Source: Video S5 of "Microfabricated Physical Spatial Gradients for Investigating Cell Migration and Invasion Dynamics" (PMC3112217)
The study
The authors build PDMS microchannels bonded to glass, in which a wide channel joins a narrow one through a tapered junction, and film how single cells of three types (bovine aortic endothelial cells, MCF-10A and MDA-MB-231) behave in this confining geometry. Taper angles in the device range from 1 to 40 degrees.

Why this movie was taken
It is a single-channel example for MCF-10A, a non-transformed human mammary epithelial line used as the non-metastatic cell type. No drug treatment or fluorescent marker is described; this is label-free transmitted-light timelapse with a 10× objective at 37°C. One channel lies horizontally, with the wide part (15 µm wide, 10 µm high) on the left, the taper in between, and the narrow part (4 µm wide, 10 µm high) on the right. Cells are loaded from the wide side. The taper angle of this channel is not stated. The methods give 2.88 min per frame; playback is 10000 times real time (1 s of video is 2.78 h). No clock or scale bar is printed.

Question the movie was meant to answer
How does a cell in the wide channel move, and what does it do, if anything, at the tapered region?

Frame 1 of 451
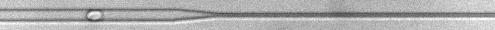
A single MCF-10A cell sits in the wide channel, still compact and apparently not yet spread or polarized. It is bright and highly refractile with smooth, rounded ends, as expected of an epithelial cell recently loaded from suspension, and it nearly spans the 15 µm width. No lamellipodium or trailing tail can be made out, so it shows no front or rear. The taper lies several cell lengths ahead, and the narrow channel beyond it looks empty.

In other work, MCF-10A cells, which are non-transformed mammary epithelium, attach through integrins, spread, and crawl by pushing actin-rich protrusions forward while myosin II contracts the rear. Walls on both sides reduce that to a one-dimensional choice: advance, stop or reverse. Keeping one direction depends on a stable front-rear axis, supported by Rac activity at the front and Rho-driven contractility behind.

The taper tests that axis. To enter the 4 by 10 µm channel, the cell would have to elongate, rearrange its cortex and cytoskeleton, and probably deform its nucleus, usually the stiffest and bulkiest organelle. It could instead stall or repolarize and turn back. With no label, the movie can show shape and position, but not the nucleus or the signalling directly.

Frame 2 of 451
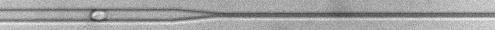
The MCF-10A cell has moved toward the taper, so it may already have a working front-rear axis despite its rounded body. Both its ends advanced roughly 6 µm in one 2.88 min interval while the channel stayed in place, close to 2 µm/min, brisk for an epithelial cell. Its length changed little, so the rear kept pace with the front, as it would if actin-driven extension ahead were matched by myosin II contraction and adhesion release behind.

No flat zone stands out from the medium ahead of the bright body, and its front and rear margins look alike. The cell therefore travels without a visible lamella, although a very thin one could escape label-free imaging at this magnification. Its polarity is inferred only from the displacement.

A single step cannot exclude slow fluid flow pushing a weakly attached cell; continued travel with changes of shape or pauses would favour crawling. The taper is still well ahead.

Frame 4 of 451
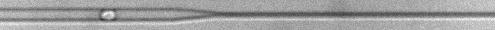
The MCF-10A cell keeps heading for the taper at a nearly steady pace, advancing roughly 6 to 7 µm and then about 6 µm in successive intervals, a little over 2 µm/min. Continuing in one direction without a pause strengthens the case for a stable front-rear axis, though steady drift in slow flow would look similar.

The body stays about 20 µm long between its dark margins while its outline changes slightly. Those margins reach both side walls, so the cell probably touches both, and pushing or adhering there could help it crawl. If it is crawling, actin-driven advance and rear retraction must be closely matched, because no stretched tail builds up and no lamella is visible ahead.

The cell is still in the uniform wide channel, so the taper has not yet squeezed it.

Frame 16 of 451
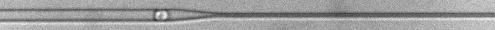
The MCF-10A cell has carried its front almost to the start of the taper, holding one direction for about 35 min without a pause or reversal. It covered roughly 70 µm, about four body lengths, at an average near 2 µm/min. Speed over successive 6 min stretches varied only modestly, between about 1.7 and 2.5 µm/min, with no clear slowing yet.

The cell body changes as it travels: it is longer and blunt-ended early on, then slants at the rear, and is shorter and rounder at the end. Such remodelling fits crawling, probably by cycles of front extension and myosin II contraction of the rear and cortex, although it does not exclude slow flow. With no obvious lamella or trailing tail, front and rear stay closely coupled, and the cell probably gains traction from the walls beside it.

Because the cell is still in the wide channel, its late rounding is probably ordinary fluctuation rather than a response to squeezing.

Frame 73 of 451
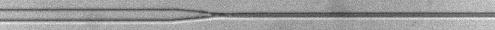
The MCF-10A cell squeezes into the taper, elongates and pushes its front into the narrow channel, then slides back before surging forward again. Its rear advances at about 1.4 µm/min on entering, then nearer 0.5 µm/min as the walls close in. The rounded body becomes a tapered wedge and loses its refractile brightness. After about 100 min the rear has almost reached the narrow entrance, and a pale leading part extends roughly 50 µm beyond it.

Over the next 50 min or so the front, the texture inside the cell and the rear all retreat together by about 15 µm. In the last 6 min the whole cell moves forward again by about 7 µm. This reversal and recovery argue against steady flow as the driver.

Because both ends go back, this is more than a rear recoiling. The front probably loses grip, so that cortical tension and a compressed nucleus push the cell toward the wider side, or the cell briefly reverses its drive. None of these is visible, and whether the cell has committed to entering is uncertain.

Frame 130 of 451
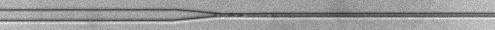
The MCF-10A cell finishes its surge, stalls at the end of the taper for about two hours, then draws most or all of its body into the narrow channel. After the first 6 min its internal texture creeps only about 7 µm in those two hours, near 0.06 µm/min. The rear is held just short of the entrance without slipping back again.

In the last 35 min the stall gives way. The pale front moves off first, at about 0.5 µm/min, and the dense contents and rear follow at about 0.3 µm/min. By the current frame the taper looks nearly empty, the probable rear lies at the entrance, and the cell extends perhaps 65 to 75 µm beyond. That length roughly fits the original cell volume squeezed into a 4 by 10 µm cross-section.

A long hold with the front already well inside suggests that bulky contents, probably the nucleus, resist entry. In other cells, stiffer nuclei take longer to pass constrictions (PMC5896979). The leading front suggests pulling from ahead, although rear contraction could help unseen. With the rear still at the entrance, retreat remains possible.

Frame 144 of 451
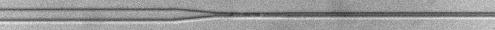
The MCF-10A cell has now committed to the narrow channel: its rear has left the entrance and travels inside, with no visible slip back. The probable rear lies roughly 20 to 25 µm past the entrance after about 40 min, and the taper behind it is empty. The mean speed, near 0.55 µm/min, is well above that of the preceding creep but still far below the wide-channel pace. Progress is fairly steady, easing from about 0.7 to 0.5 µm/min.

The release fits the idea that deforming the cell at the entrance was the main barrier. Once the body, probably including the nucleus, is inside a uniform cross-section, further travel needs little additional deformation, while wall adhesion and friction still cost force. The dense texture inside the cell and the pale zone ahead of it shift forward by about the same distance as the rear. The whole cell is therefore translocating rather than just shortening from behind.

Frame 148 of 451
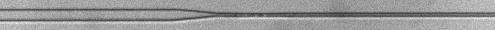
The MCF-10A cell keeps moving along the narrow channel, slowly but evenly. Its rear and the dense texture inside it advance together by about 4 to 5 µm in 11.5 min, near 0.5 µm/min, with no backward slip. Such even travel fits front extension, myosin II contraction and release of rear adhesions running continuously rather than in jerks, although only the movement itself is visible.

The dense mottled part stays about 40 µm long. A paler zone reaches a further 25 µm or so ahead, giving a whole cell of roughly 65 to 70 µm. This pale zone is probably a leading part with fewer organelles; its tip is too faint to time over so short an interval. The internal texture keeps its pattern as it moves, so the cell is carrying its contents forward rather than shortening onto a fixed front. The nucleus cannot be identified in it. The empty taper behind supports continued commitment to the narrow channel.

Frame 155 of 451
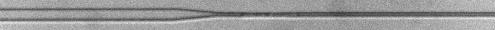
The MCF-10A cell moves deeper into the narrow channel, and its body travels as a unit. Over about 20 min its rear and internal texture both advance roughly 10 µm, near 0.5 µm/min and at an almost constant pace. The pale leading zone also moves forward by about the same amount, so the dense part stays near 40 µm long and the whole cell near 65 to 70 µm.

Front extension and rear release therefore stay closely coupled, as they would if protrusion ahead and myosin II-driven retraction behind were matched minute by minute.

The pace still stays at about a quarter of that in the wide channel, even in a uniform cross-section. Wall friction, adhesion and a persistently compressed cell body probably limit it, but the nucleus cannot be identified.

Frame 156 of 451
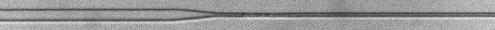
The MCF-10A cell holds its place in the narrow channel, with no clear advance or slip back over this single 2.88 min interval. The mottled stretch marking its dense body stays in about the same place past the entrance, and the taper behind it remains empty. At its recent pace of roughly 0.5 µm/min it would have moved only about 1.5 µm, too little to separate a pause from slow crawling at this contrast. The lack of recoil fits a cell still anchored to the walls, probably by adhesions, with its compressed body stable in the uniform cross-section.

The wide channel behind it is empty, with no second cell that could follow or push.

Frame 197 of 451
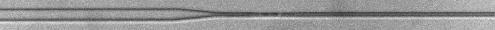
The MCF-10A cell is still advancing in the narrow channel, but it has slowed to a creep. Over about two hours the dense part of its body and its probable rear each gain only about 10 µm, near 0.1 µm/min. That is about a fifth of its recent pace and a small fraction of its wide-channel speed. Most of the gain comes in the first hour, after which the cell nearly stalls.

The dense part stays around 40 µm long, with the pale leading zone still extending some 25 µm farther. The cell neither slips back nor rounds up, so front and rear remain coupled. It therefore probably still has polarity and wall adhesion, but little net drive.

The slowing comes well past the entrance in a uniform cross-section, so deformation at entry cannot alone explain it. Persistent nuclear compression, strong adhesion or wall friction, or weakening front protrusion could each contribute; label-free imaging cannot separate them. The earlier idea that further travel would need little extra effort now looks too optimistic.

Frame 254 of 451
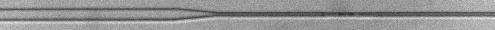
The MCF-10A cell recovers from its creep and crawls steadily deeper into the narrow channel, so the earlier slowdown was a temporary loss of net drive, not a stall. Over about 2.7 hours the leading end of its dense body gains roughly 105 µm, averaging near 0.6 µm/min. It starts at about 0.4 µm/min, quickens to about 0.7, slows to about 0.5, then speeds up to about 0.9, with no visible reversal.

The rear keeps pace, leaving the dense part a little over 40 µm long and the whole cell, with its pale leading zone, around 60 to 70 µm. Front advance and rear release therefore stay coupled while the whole cell translocates.

Because the channel is uniform, constant wall confinement or nuclear compression alone cannot explain both the creep and the recovery. Fluctuating protrusion, adhesion turnover or myosin II contraction is more likely, though unlabelled. Travel is still only about a third of the wide-channel speed, so confinement probably continues to cost force.

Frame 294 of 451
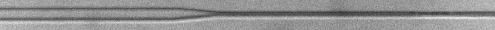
The MCF-10A cell speeds up in the narrow channel, and by the end it crawls almost as fast as it did in the wide one. Over about 1.9 hours the leading end of its dense body gains roughly 125 to 130 µm. Its pace rises from about 0.6 µm/min to just over 1, dips to about 0.8, then climbs to nearly 2 µm/min, with no reversal.

The rear keeps pace, leaving the dense part around 45 µm long and the whole cell, with its pale leading zone, around 70 to 75 µm. The whole cell therefore translocates, stretching only slightly as it accelerates. Rear release, probably myosin II contraction with adhesion turnover, still matches protrusion even at the higher speed.

The earlier idea that confinement itself kept the cell slow now looks too strong, because the uniform channel still squeezes it just as tightly. The cell has more likely adapted, perhaps through weaker adhesion, a softened cortex or a better-aligned front-rear axis, though none can be seen here. Local differences in wall coating or friction could also contribute.

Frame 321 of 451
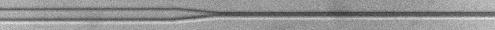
The MCF-10A cell crawls out of view along the narrow channel at about its wide-channel speed, so it has passed the taper and kept its direction to the limit of this field. Its dense body and probable rear advance together at roughly 2 to 2.5 µm/min at first, then near 2 µm/min, with no reversal. The front passes the edge of view first. The rear follows within about 50 min, and the channel then stays empty for the remaining 26 min or so, with no return.

The dense part, 40 to 50 µm long, stays intact while it can be followed, so protrusion and rear release, probably myosin II-driven, remain coupled at full speed. Sustaining that pace in the 4 µm channel strengthens the view that confinement alone did not set the earlier slow pace. The main visible cost was at entry, followed by hours of variable recovery, probably through cytoskeletal and adhesion remodelling. What the cell does beyond the field is unknown.

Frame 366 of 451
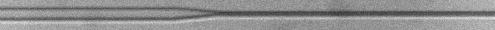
The MCF-10A cell does not come back: the narrow channel, taper and wide channel all stay empty for about 2.2 hours, with only compression flicker inside the narrow channel. With the preceding gap, it has been out of view for about 2.6 hours, long enough at its exit speed of roughly 2 µm/min for a reversal and return. The cell therefore probably kept its front-rear axis or stopped farther along, but a reversal far beyond the field, or a return still under way, cannot be excluded.

No second cell enters from the wide side either. The passage seen here was thus a solitary one, with no visible cell behind to push or guide it. The empty channel adds nothing about mechanism.

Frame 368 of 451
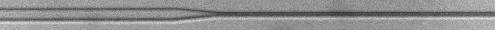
The MCF-10A cell stays out of view, and no other cell enters: the wide channel, taper and narrow channel remain empty across these two intervals, just under 6 min. Faint grain just inside the narrow entrance differs from frame to frame without moving in any direction, so it is compression flicker rather than a cell edge or material left behind.

At its exit speed of about 2 µm/min the cell would have covered only some 12 µm in this time, so the interval barely extends the earlier evidence against a return. It neither strengthens nor weakens the view that the cell kept its front-rear axis after leaving, and it says nothing new about how the cell got through the taper.

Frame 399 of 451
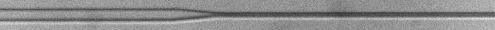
The MCF-10A cell still does not return, and no other cell enters. The wide channel, taper and narrow channel stay empty for a further 1.5 hours or so, with only compression grain along the narrow channel that never forms a moving edge.

The cell has now been out of view for roughly 4.2 hours. At its exit speed of about 2 µm/min, a cell that reversed within about 250 µm of the field edge and kept that pace would have reappeared by now. This modestly strengthens the view that it kept its front-rear axis well beyond the taper. It could equally have stopped, slowed as it did earlier in the narrow channel, or turned back farther away, so its persistence out there is still a guess. The empty channel says nothing new about protrusion, adhesion or nuclear deformation during the passage.

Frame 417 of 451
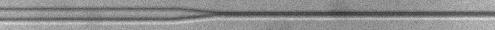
The MCF-10A cell still does not return, and no other cell enters. The wide channel, taper and narrow channel stay empty for a further 52 min or so, and the grain at the far end of the narrow channel, where a returning cell would first appear, changes without forming an edge that moves inward.

The cell has now been out of view for about 5 hours. At its exit speed of about 2 µm/min, a reversal within roughly 300 µm of the field edge should have brought it back, a small extension of the earlier limit. A cell that stopped, or crept as it did earlier in the narrow channel, would look the same from here, so lasting front-rear polarity remains a guess. The interval adds nothing about how the cell got through the taper.

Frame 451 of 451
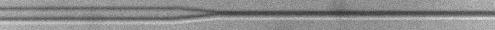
The MCF-10A cell has not returned by the end of the movie, and no other cell enters. The wide channel, taper and narrow channel stay empty for the last 1.6 hours or so, with only compression grain that never forms a moving edge. The cell has now been out of view for about 6.6 hours, so a reversal within roughly 400 µm of the field edge, at its exit speed of about 2 µm/min, should have brought it back. A cell that stopped or crept farther along would look the same.

For the movie's question, this one cell approached steadily, stalled and slipped back at the taper, then squeezed in and passed through without turning round in view. A non-transformed epithelial cell can therefore make this passage alone. The hours of slow, uneven travel afterwards probably reflect nuclear and cortical deformation followed by cytoskeletal and adhesion remodelling, none of it seen directly. One cell cannot show how often MCF-10A cells do this.

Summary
This single MCF-10A cell moves persistently in one direction, apart from one retreat at the taper. In general, actin-driven extension at the front is balanced by myosin II contraction and adhesion release at the rear; neither is labelled here. For the first 43 min it travels along the wide channel at about 2 µm/min, compact and rounded. In the taper it elongates and slows, and by 2.4 h a pale leading part reaches about 50 µm into the narrow channel. The whole cell, front included, then slides back about 15 µm until about 3.3 h, recovers most of this within about 10 min, and stalls until about 5.6 h. Its front then moves off, its body is inside by about 6.2 h, and its rear has clearly left the entrance by 6.9 h. It travels at roughly 0.5 µm/min, creeps at about 0.1 µm/min from 7.4 to 9.5 h, recovers, and reaches about 2 µm/min before leaving view near 15 h. It does not return by 21.6 h. The main barrier was probably deformation of the nucleus and cortex at entry, but inside a uniform channel its drive, grip or friction must also have varied.

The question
The movie answers this clearly for one cell's behaviour, but only partly for MCF-10A cells generally. In the wide channel the cell moves persistently toward the taper without reversing (frames 1 to 16). At the taper it deforms, slides back once, stalls and squeezes in (frames 16 to 130, completed by 144), without leaving the taper to go back. It then crawls through the narrow channel and out of view (frames 144 to 321), which stays empty to frame 451. Weak contrast leaves the front's tip and exact entry time uncertain. Passage is not the only outcome: in the companion multichannel Video S1, one MCF-10A cell turns back at its taper and another sits in its taper for about 12 h. This movie cannot show the mechanism, how often cells pass, or the effect of taper angle.

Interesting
First, both ends of the cell and its contents slide back together in the taper over about 50 min, then surge forward. The front may lose grip so that cortical and nuclear recoil wins for a time, or drive may briefly reverse. I am confident of the movement, not its cause. Image labelled nuclei, F-actin and myosin II, and compare lamin A/C depletion or blebbistatin; stiffer nuclei slow passage through constrictions in other cells (PMC5896979).

Second, the cell creeps, then speeds up about twentyfold in a uniform channel. It may remodel its adhesions or cortex, but wall coating could vary locally. I am confident of the speed change, not its cause. Image paxillin and F-actin, map the coating, and see whether different cells slow at the same place.

Third, the cell approaches rapidly while rounded, without a visible lamella. It may gain traction by wall friction and actomyosin flow, as some other confined cells do without focal adhesions (PMC12019219). Confidence is low: a thin lamella could be missed. Steady flow is unlikely, since cells in Video S1 move both ways, even within one channel, but a small contribution remains possible. Track tracer beads, label actin, and block integrins.

